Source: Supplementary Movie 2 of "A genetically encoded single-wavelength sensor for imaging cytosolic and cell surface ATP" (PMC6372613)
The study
The authors build green fluorescent ATP sensors (iATPSnFRs) by inserting circularly permuted superfolder GFP into the ATP-binding epsilon subunit of a bacterial F0F1-ATPase, and test them in solution, cultured cells and mouse brain tissue.

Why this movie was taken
It is part of the first tests of the sensors in mammalian cells. HEK293 cells transiently express iATPSnFR1.1, fused to a secretion signal and a PDGF receptor transmembrane domain so as to display it on the outer cell surface. The sensor is designed to fluoresce more when it binds ATP. Cells are under constant buffer flow; 100 µM and 1 mM ATP are added and washed out at 30-second intervals (exact switch times are not given). Single panel, confocal imaging. The first 25 frames were averaged as baseline (F0), and all images are pseudocoloured by F/F0 (scale 0–2), so colour shows fluorescence relative to baseline. The printed clock runs from 0 to 178 s over 179 frames, about 1 s apart. Scale bar 10 µm.

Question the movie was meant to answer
Does the fluorescence of surface-displayed iATPSnFR1.1 change when ATP is added and washed out, and if so where on the cells and by how much at each concentration?

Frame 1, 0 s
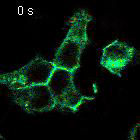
These HEK293 cells carry an ATP sensor on their outer surface, and at 0 s it is in its resting, low-ATP state. The secretion signal sends iATPSnFR1.1 through the ER and Golgi, and the PDGF receptor segment anchors it in the plasma membrane with its ATP-binding domain facing the bath. When ATP binds, the bacterial epsilon subunit should fold around it and alter the environment of the inserted GFP's chromophore, raising fluorescence without any cell signalling. The flowing buffer should carry away ATP the cells release, so the coming 100 µM and 1 mM pulses test the sensor's size of response, reversibility and location.

The sensor outlines a cluster of about four cells and a lone neighbour, with ratios scattered around baseline; the pixel speckle is probably noise in dim regions. Cell–cell contacts stand out, probably because two sensor-bearing membranes lie together there, and thin membrane stretches extend beyond the cluster. Nuclear regions are dark. The lone cell also has a dense patch beside its nucleus, probably sensor still in the secretory pathway, though membrane cut obliquely could look similar. If that pool is internal, added ATP should not reach it, whereas exposed membrane should respond.

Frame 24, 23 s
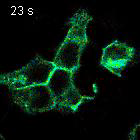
The sensor stays at rest: over these 23 s the membranes at cell–cell contacts, the free edges and the lone cell's perinuclear patch all hold near baseline. Individual pixels flicker up and down with no lasting direction, which supports reading the earlier speckle as noise. The cells also keep their shapes and contacts, so movement is not feeding false ratio changes into the membrane outlines.

Because these frames make up almost all of F0, an average ratio near 1 is built in. The informative part is the lack of a visible trend, which argues against strong bleaching, rapid delivery of new sensor to the surface, or a large pulse of ATP from the cells. It does not show that ATP is absent. Low levels released by the cells, probably diluted by the flow, could sit below what a sensor being tested at 100 µM to 1 mM can report. A sustained rise along exposed membrane would now stand out clearly.

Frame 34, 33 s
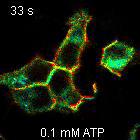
The surface sensor is now binding ATP. Membranes stayed near baseline through 31 s, just after the 0.1 mM label appeared at 30 s, then exposed membrane across the cluster and lone cell began to brighten at 32 s and was most of the way to its new level by 33 s, with some edges near the top of the ratio scale. The short lag is probably solution arrival. A rise within about 2 s fits direct binding and folding of the epsilon subunit, and is too fast for delivery of new sensor; the related iATPSnFR2 sensors also reach full fluorescence within 1–2 s [PMC11126915].

Free edges, thin processes and several contacts respond, while the lone cell's perinuclear patch stays near baseline. That supports an internal pool that bath ATP cannot reach. The central slanted contact lags, only about a third of the way up at 33 s, and the long contact rises most toward its outer end, so ATP is probably still diffusing into narrow clefts; ectonucleotidases or less accessible sensor could contribute. One thin process rises on one side and dips on the other, suggesting a slight shift that exaggerates some edge ratios.

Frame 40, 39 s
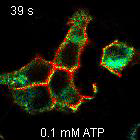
The sensor in the buried contacts catches up with the exposed membrane, so ATP is now reaching the narrow clefts between cells. The central slanted contact, only partly raised at 33 s, gains most of its rise by 34 s and creeps up until about 38 s. It passes its half-way point roughly 1–2 s after most exposed edges, and the inner end of the long contact about 1 s after them. This weakens the idea that the sensor there is inaccessible or that ectonucleotidases keep the clefts clear of ATP.

Free diffusion across a cell's width should take well under a second, so even this short lag suggests hindered diffusion or ATP held up by binding to dense sensor. A bath concentration still rising is a weaker explanation, because free edges are nearly at their plateau by 34 s. Most exposed membrane settles at an intermediate-to-high ratio, roughly 1.6–1.8 times baseline, below the top of the scale; clipping affects the contacts most, where about a third of the membrane reaches the limit.

The lone cell's perinuclear pool stays near baseline and the leftmost cell's rises only slightly, probably from out-of-focus surface light, further supporting an internal, ATP-inaccessible location.

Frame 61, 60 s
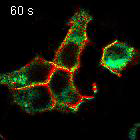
The surface sensor holds a sustained ATP-bound state, as expected when binding and release balance at a steady bath concentration. From 39 to 60 s the contacts, free edges and thin processes stay well above baseline, and most fluctuate without a lasting direction. The reporter therefore shows little desensitisation, bleaching or loss from the surface over about 20 s, and flow probably replaces any ATP that ectonucleotidases break down. The lone cell's rim, which is unclipped, is the exception: its ratio slips by a few per cent over the pulse, so a slight fatigue of the signal or a small focus change is possible. Pixels at the top of the scale, mostly in contacts, could hide a similar drift.

The lone cell's perinuclear pool still fluctuates around baseline and the others are only slightly raised, which fits sensor shielded inside the cells. The lower-left cell's outer edge also responds weakly, perhaps because nearby internal signal dilutes it.

By 60 s the ATP label is gone, yet the membranes remain bright. Residual ATP probably still bathes them, as solution exchange lagged at onset too, so reversibility remains untested.

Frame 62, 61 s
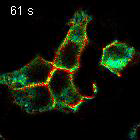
The surface sensor is probably starting to release ATP as flowing buffer lowers the bath concentration. Between 60 and 61 s, ratios fall together along much of the exposed membrane: the lone cell's edge, the middle cell's free side and the upper cell's flanks. That shared direction looks unlike the earlier scattered flicker, though one second is too short to be certain. A partial drop this soon would suit direct unbinding and unfolding of the epsilon subunit, without removal of sensor from the surface.

Contacts also begin to fall, but the long contact and parts of the slanted one stay high. Clefts may clear slowly, just as they filled slowly, although display clipping could hide early loss there. The transverse contact and thin process are high on one side and near baseline on the other, so a slight shift still distorts those ratios. The perinuclear pools stay near baseline, perhaps dipping slightly as out-of-focus surface light declines.

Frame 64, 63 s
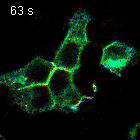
The surface sensor is releasing its ATP, which confirms that the drop at 61 s was the start of washout. Exposed membrane on the upper cell's flanks, the leftmost cell's free edge and most of the lone cell's rim is partly down by 62 s and close to baseline by 63 s. The outlines remain at about resting brightness, so the sensor is unbinding ATP and unfolding rather than leaving the surface. Loss within about 3 s puts an upper limit on unbinding time; bath exchange may set the pace.

The contacts empty more slowly. The long contact falls first toward its outer end, while its inner end is still elevated at 62 s and intermediate at 63 s; the slanted contact also stays modestly raised. This mirrors the filling order and supports slow exchange through narrow clefts, perhaps with ATP rebinding to dense sensor. The thin process still pairs high and low sides, so its apparent retention is probably a slight shift. The perinuclear pools show no comparable fall.

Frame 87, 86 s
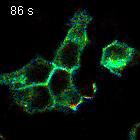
The surface sensor has now released its ATP in the clefts too and settles back into its resting state, so the response to 0.1 mM is visibly reversible. The long contact between the leftmost and lower-left cells is almost at baseline by 64 s, and the slanted contact, the slowest to empty, gets there by about 66–67 s. Free edges had cleared by about 63–64 s, so the buried membrane trails by only 1–3 s. That fits somewhat hindered clearance from narrow spaces, probably with some rebinding, rather than a slower sensor.

Between about 65 and 75 s several free edges and the transverse contact read slightly below their starting level, by a few per cent, and most have recovered by the late 80s. The transverse contact stays a little low. A small, mostly temporary loss of signal after the pulse is therefore possible, although a slight focus change would look the same; there is no large lasting loss of sensor. The perinuclear pools show no lasting change. The thin process and its base keep paired high and low sides long after washout, and the middle cell's lower edge climbs slowly through this rest, supporting a small shift rather than retained ATP. No second response is visible yet.

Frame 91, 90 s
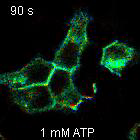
The surface sensor is still in its resting state: from 86 to 90 s the contacts, free edges and perinuclear pools fluctuate around baseline, even though the 1 mM ATP label appears at 90 s. The inner part of the long contact is a little higher at 90 s than in earlier flicker, but the exposed edges that responded promptly to 0.1 mM do not rise with it, so this is weak evidence of ATP arriving. Solution probably has not yet reached the cells, as at the first pulse, when brightening also trailed the label.

This quiet stretch gives the second pulse a clean start, with little ATP visibly left over in the clefts. At 0.1 mM only part of the membrane, mainly in the contacts, reached the top of the ratio scale, so a larger response to 1 mM should still show in the weaker edges. The thin process keeps its paired high and low sides without added ATP, as expected from a shift.

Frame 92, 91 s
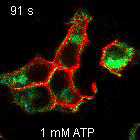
The surface sensor binds ATP again, now at 1 mM. Within one second, ratios jump to or near the top of the scale along the upper cell's flanks, the leftmost cell's free edge, the middle cell's free side and much of the lone cell's rim. This second response shows that the sensor survived the first cycle in working form.

The clefts respond much sooner than at 0.1 mM: the long and transverse contacts are already high and the slanted contact is mostly up, still lowest at its inner end. A tenfold higher source probably brings the clefts to a sensor-filling concentration sooner, even if diffusion is just as hindered, and dense binding sites hold ATP back less. Clipping at twofold hides how much larger the response is.

The perinuclear pools rise only a little in the same second, least in the lone cell and leftmost cell, far less than the membrane. That small shared step is probably out-of-focus light from responding membrane above and below, and it argues against a large general brightness or focus change. The lower-left cell's outer edge responds weakly again, though somewhat more than at 0.1 mM. A slight shift may exaggerate some edges.

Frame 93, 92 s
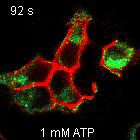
The sensor buried in the clefts has now bound ATP as well, completing the visible spread of the 1 mM response in about two seconds. The slanted contact, mostly up at 91 s and lowest toward its inner end, reaches the top of the scale along its whole length by 92 s. The long contact fills in its remaining intermediate stretches. At 0.1 mM the slanted contact took until 34 s to gain most of its rise and about 38 s to level off.

The slanted contact still finishes after most exposed membrane, which supports hindered entry of ATP, with the higher concentration probably overcoming diffusion and binding delays sooner. The other contacts show no lag that one-second sampling can resolve. Part of this apparent speed may be clipping, since a larger response crosses twofold earlier even if it approaches its plateau no faster.

The perinuclear pools stay far below the membrane even with 1 mM ATP outside, with only the small rise seen at 91 s, strengthening the case that they are internal. The lower-left cell's outer edge still responds weakly.

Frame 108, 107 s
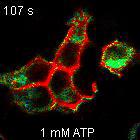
The surface sensor remains ATP-bound in 1 mM ATP, but its signal is not quite steady. The buried contacts stay at the top of the ratio scale from 92 to 107 s, where clipping would hide any change. Free edges that are less clipped drift down slowly: the lone cell's rim and the leftmost cell's free edge are visibly lower by 107 s than at 92–95 s, and the upper cell's flanks slip slightly. The fall is gradual over many seconds and the ATP label is still on, so washout is unlikely.

A slow, partial loss of signal at a steady ATP concentration could come from bleaching or a reversible dark state of the brightly excited sensor, loss of sensor from the surface, or a small focus change; the movie does not separate these. No displacement event occurs at 107 s, although the thin process keeps its paired high and low sides.

The perinuclear pools hold the small rise seen at the start of the pulse without climbing further, so after some 15 s in 1 mM ATP there is no visible slow entry of ATP. The lower-left cell's outer edge stays weak.

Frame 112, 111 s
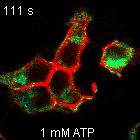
The surface sensor stays ATP-loaded in 1 mM ATP. The contacts remain at the top of the ratio scale, and from 107 to 111 s the free edges change little from one second to the next. The lone cell's rim and the leftmost cell's free edge hold at the lower level they had reached by 107 s rather than recovering to that of 92–95 s, so the earlier decline looks like a slow trend and not a passing dip. The middle cell's free side varies slightly along its length, as expected for thin membrane and small jitter. Clipping could hide a similar decline in the contacts.

The perinuclear pools show no new change after about 20 s in 1 mM ATP. They remain slightly above their resting level, the upper cell's most and the lone cell's only marginally, as they have since the pulse began. A step with the membrane followed by a plateau fits out-of-focus surface light better than ATP slowly entering the compartment. The lower-left cell's outer edge stays weak.

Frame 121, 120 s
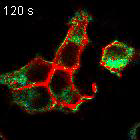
The surface sensor remains ATP-bound through 120 s, even though the 1 mM label, still on at 119 s, has now gone. The long, slanted and transverse contacts stay largely at the top of the ratio scale. Free edges continue their slow slide: the lone cell's rim and the leftmost cell's free edge are now clearly below their level of 92–95 s, with only slight loss on the upper cell's flanks. As at the end of the first pulse, buffer has probably not yet replaced the ATP at the cells, so unbinding from the 1 mM state is still untested.

About 29 s in 1 mM ATP has therefore caused a modest loss of signal where clipping allows it to be seen. Fatigue of the illuminated sensor, loss from the surface or a slight focus change could cause it. The perinuclear pools still sit only slightly above baseline, so ATP has not visibly reached them. The faint raised signal over the upper and leftmost cells' nuclei is probably out-of-focus light from responding membrane above and below, rather than sensor inside the nucleus.

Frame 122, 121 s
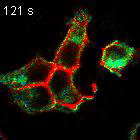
The surface sensor is probably beginning to release ATP as buffer replaces the 1 mM solution. Between 120 and 121 s, intermediate ratios appear together on the middle cell's free side, both flanks of the upper cell and much of the lone cell's rim. The step is larger than the slow slide during the pulse, follows loss of the ATP label and matches the timing of the first washout, but one second is not decisive.

Buried membrane again holds on longer: the long, slanted and transverse contacts keep a core at the top of the scale, with only their margins slipping to intermediate values. Slow clearance from clefts, probably with rebinding, would explain this, but clipping can also hide early loss where the 1 mM response lay well above twofold. The thin process also stays high, but its paired high and low sides make it a poor guide. The perinuclear pools dip only slightly, so the fall is largely confined to ATP-accessible membrane.

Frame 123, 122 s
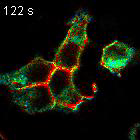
The surface sensor is now clearly unloading from 1 mM ATP, so the drop at 121 s was the start of washout. The fall continues in the same direction across both the cluster and the lone cell: the upper cell's flanks, the leftmost cell's free edge, the middle cell's free side and the lone cell's rim are at intermediate ratios by 122 s. The pace resembles the first washout, as expected if bath clearance and unbinding, rather than loss of sensor, set it.

The clefts are now emptying visibly too. The transverse contact drops to intermediate values at its open end while parts farther in stay high, and the slanted and long contacts keep only a partial high core. Loss from the open end inward again fits hindered escape of ATP, though a slight shift probably adds to side-to-side differences across the slanted contact and thin process.

The perinuclear pools lose the slight elevation they carried during the pulse, probably because out-of-focus surface light is fading.

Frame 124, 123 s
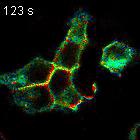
The surface sensor on exposed membrane has now given up most of its ATP. The leftmost cell's free edge and the lone cell's rim are close to baseline by 123 s, while the upper cell's flanks and the middle cell's free side are still modestly raised. Counted from loss of the label, this fall runs a little under a second behind the one after 0.1 mM. A tenfold higher concentration should need extra time to dilute to the level at which the sensor empties, so so short a delay suggests that the bath clears within about a second and that unbinding is also fast. One-second sampling and clipping limit this.

The clefts still trail. The transverse contact has dropped to intermediate ratios, and the long contact is intermediate, lower toward its outer end, so ATP is probably still leaving from the open ends. The slanted contact stays high on the leftmost cell's side but nears baseline on the other, so a slight shift probably exaggerates its retention. The lone cell's perinuclear pool dips slightly, consistent with fading out-of-focus surface light.

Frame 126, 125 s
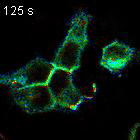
The sensor in the clefts is now releasing its remaining ATP. The long, transverse and slanted contacts fall from intermediate ratios at 123 s to only slightly raised at 124 s, and are at or just above baseline by 125 s, trailing exposed membrane by about a second. So the 1 mM response is also reversible.

The clefts empty on much the same schedule as after 0.1 mM, within a few seconds of the label going off, so trapping and rebinding in narrow spaces slow clearance only modestly even from a tenfold higher load. High margins on the slanted contact, the middle cell's free side and the thin process weaken together by 125 s as the ATP signal goes.

The exposed membrane does not simply stop at baseline. By 125 s the leftmost cell's free edge, the upper cell's left flank and the lone cell's rim read somewhat below their starting level, and the leftmost cell's perinuclear pool is low as well. Some signal may have been lost from the surface during the pulse, but because an internal pool dips too, a small focus or solution effect probably contributes.

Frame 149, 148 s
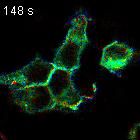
The surface sensor has finished releasing ATP, but its signal first falls below the resting level and then climbs back. Free edges and contacts alike reach a low at about 126–131 s, with membrane brightness roughly 5–25% under baseline, deepest on the leftmost cell's and middle cell's free edges. By 148 s most have recovered much of the loss; those two edges and the transverse contact are still low. The undershoot follows the slow decline seen during 1 mM ATP, so both could reflect sensor that is temporarily dark or removed from the surface. The leftmost and lone cells' perinuclear pools also dip and recover slightly, however, so a focus or solution effect, such as pH, probably contributes.

High ratios persist just inside the middle cell's free side and along the thin process, next to low ones, which probably reflects displacement rather than retained ATP. A small spot near the leftmost cell's perinuclear pool, raised since the 1 mM pulse, also stays high after the membrane has emptied. It is probably an organelle or membrane fold that moved there, though sensor taken up with ATP cannot be ruled out. The middle cell's lower edge climbs over the same seconds.

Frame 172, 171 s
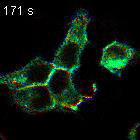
The surface sensor stays ATP-free from 148 to 171 s, about 50 s after the 1 mM washout began, and its recovery from the undershoot levels off. The upper cell's flanks, the lone cell's rim and the slanted contact are back around baseline. The leftmost cell's and middle cell's free edges remain clearly low, and the transverse contact slightly so. There is no delayed ATP response and no visible late release of ATP from the clefts. Most sensor signal has therefore returned after two cycles, but a small lasting loss, or an edge that has moved inward or out of focus, remains on some membrane.

The middle cell's lower edge, near the base of the thin process, keeps strengthening high ratios along its inner side, next to ordinary or low ones. Because other exposed membrane does not rise with it, slow creep of this edge relative to its baseline position is likelier than ATP binding.

The lone cell's perinuclear pool stays slightly above its starting level, as do several cell interiors, while some outer edges are low. That combination probably reflects a slow change in focus or cell shape; continued sensor synthesis is possible but not shown.

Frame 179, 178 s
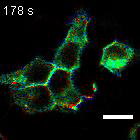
The surface sensor ends the movie in its resting state. From 171 to 178 s the contacts and most free edges only flicker, almost a minute after 1 mM washout began, so ATP occupancy is back to about its starting level. The leftmost cell's and middle cell's free edges still read somewhat low.

The middle cell's lower edge is still climbing and ends at its highest resting ratio so far, as it has crept upward through both rests. Because neighbouring exposed membrane stays at or below baseline, progressive local displacement remains likelier than bound ATP. The small spot in the leftmost cell, near the outer end of the long contact, has stayed high since the 1 mM pulse.

Across both pulses, ATP-accessible membrane responded within seconds and reversibly, clefts trailed by about 1–3 s, and perinuclear pools changed little, as expected of a surface-displayed sensor. At 0.1 mM most membrane settled at roughly 1.6–1.9 times baseline, with only part of it clipped; at 1 mM the contacts and much of the free edge reached the twofold limit. The 1 mM response was therefore larger, but the movie cannot say by how much.

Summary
HEK293 cells display iATPSnFR1.1 on their outer surface. ATP binding should fold the bacterial epsilon subunit and brighten the inserted GFP; release should reverse this. The sensor rests near baseline through 31 s. In 0.1 mM ATP, exposed membrane begins to brighten at 32 s and is near its plateau by 34 s; buried cell–cell contacts follow about 1–2 s later and level off by 37–38 s. The response persists to 60 s. During washout, free edges fall from 61 to about 63 s and the last contact clears by about 66–67 s. In 1 mM ATP, exposed membrane responds by 91 s and contacts by 92 s. Contacts stay at the top of the scale to 120 s, while less-clipped free edges decline slowly. Exposed membrane is largely unloaded by 123–124 s and contacts by about 125–126 s. The membrane signal then dips below baseline at about 126–131 s and recovers over the next 20–30 s, incompletely on some edges. Perinuclear pools change only slightly throughout, probably because ATP cannot reach sensor inside the cells.

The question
The movie clearly shows that fluorescence rises with ATP and falls again on washout, mainly at free edges, thin processes and contacts (32–38, 61–67, 91–92 and 121–126 s). Perinuclear pools rise only a little, probably from out-of-focus surface light. The size is partly answered. In 0.1 mM, most membrane settles at roughly 1.6–1.9 times baseline, if the ratio scale is linear. In 1 mM, contacts and much of the free edge reach the twofold limit, and weaker stretches, such as the lone cell's rim and the lower-left cell's outer edge, rise further than at 0.1 mM. The 1 mM response is therefore larger, but clipping hides its true maximum. Some edge ratios, notably along the thin process and the middle cell's lower edge, are distorted by displacement. Without a non-binding sensor control, the movie alone cannot exclude pH or other solution effects; buffer exchange alone can transiently brighten circularly permuted GFP sensors in other cultured cells [PMC11126915].

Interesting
Contacts fill and empty about 1–3 s after free edges, and at 1 mM only the slanted contact visibly lags on filling. Narrow clefts, with rebinding to dense sensor, probably slow ATP exchange modestly. I am moderately confident, although one-second sampling, clipping and shifts affect the timing. Faster imaging of unclipped intensity, with an inert dye and varied sensor density, could separate diffusion from binding.

Membrane signal slides during 1 mM ATP and undershoots baseline afterward before recovering. Reversible darkening of the illuminated sensor, temporary loss from the surface, pH or focus could cause this; some perinuclear pools dip slightly too, so my confidence in any one cause is low. Varying light dose, adding a surface reference dye and repeating with a non-binding sensor would separate them.

Perinuclear pools largely ignore about 30 s of 1 mM ATP. They are probably sensor in the secretory pathway; I am fairly confident that ATP cannot reach them. Their steady ratio does not reveal luminal ATP, since they could be empty, saturated or quenched. ER and Golgi markers, surface antibody labelling and controlled permeabilisation could test this.

The lower-left cell's outer edge responds weakly at both concentrations, though more at 1 mM. Internal fluorescence may dilute a small surface pool, or this membrane may carry less functional sensor; my confidence is low. Surface-only labelling and z-stacks during ATP pulses would distinguish these.

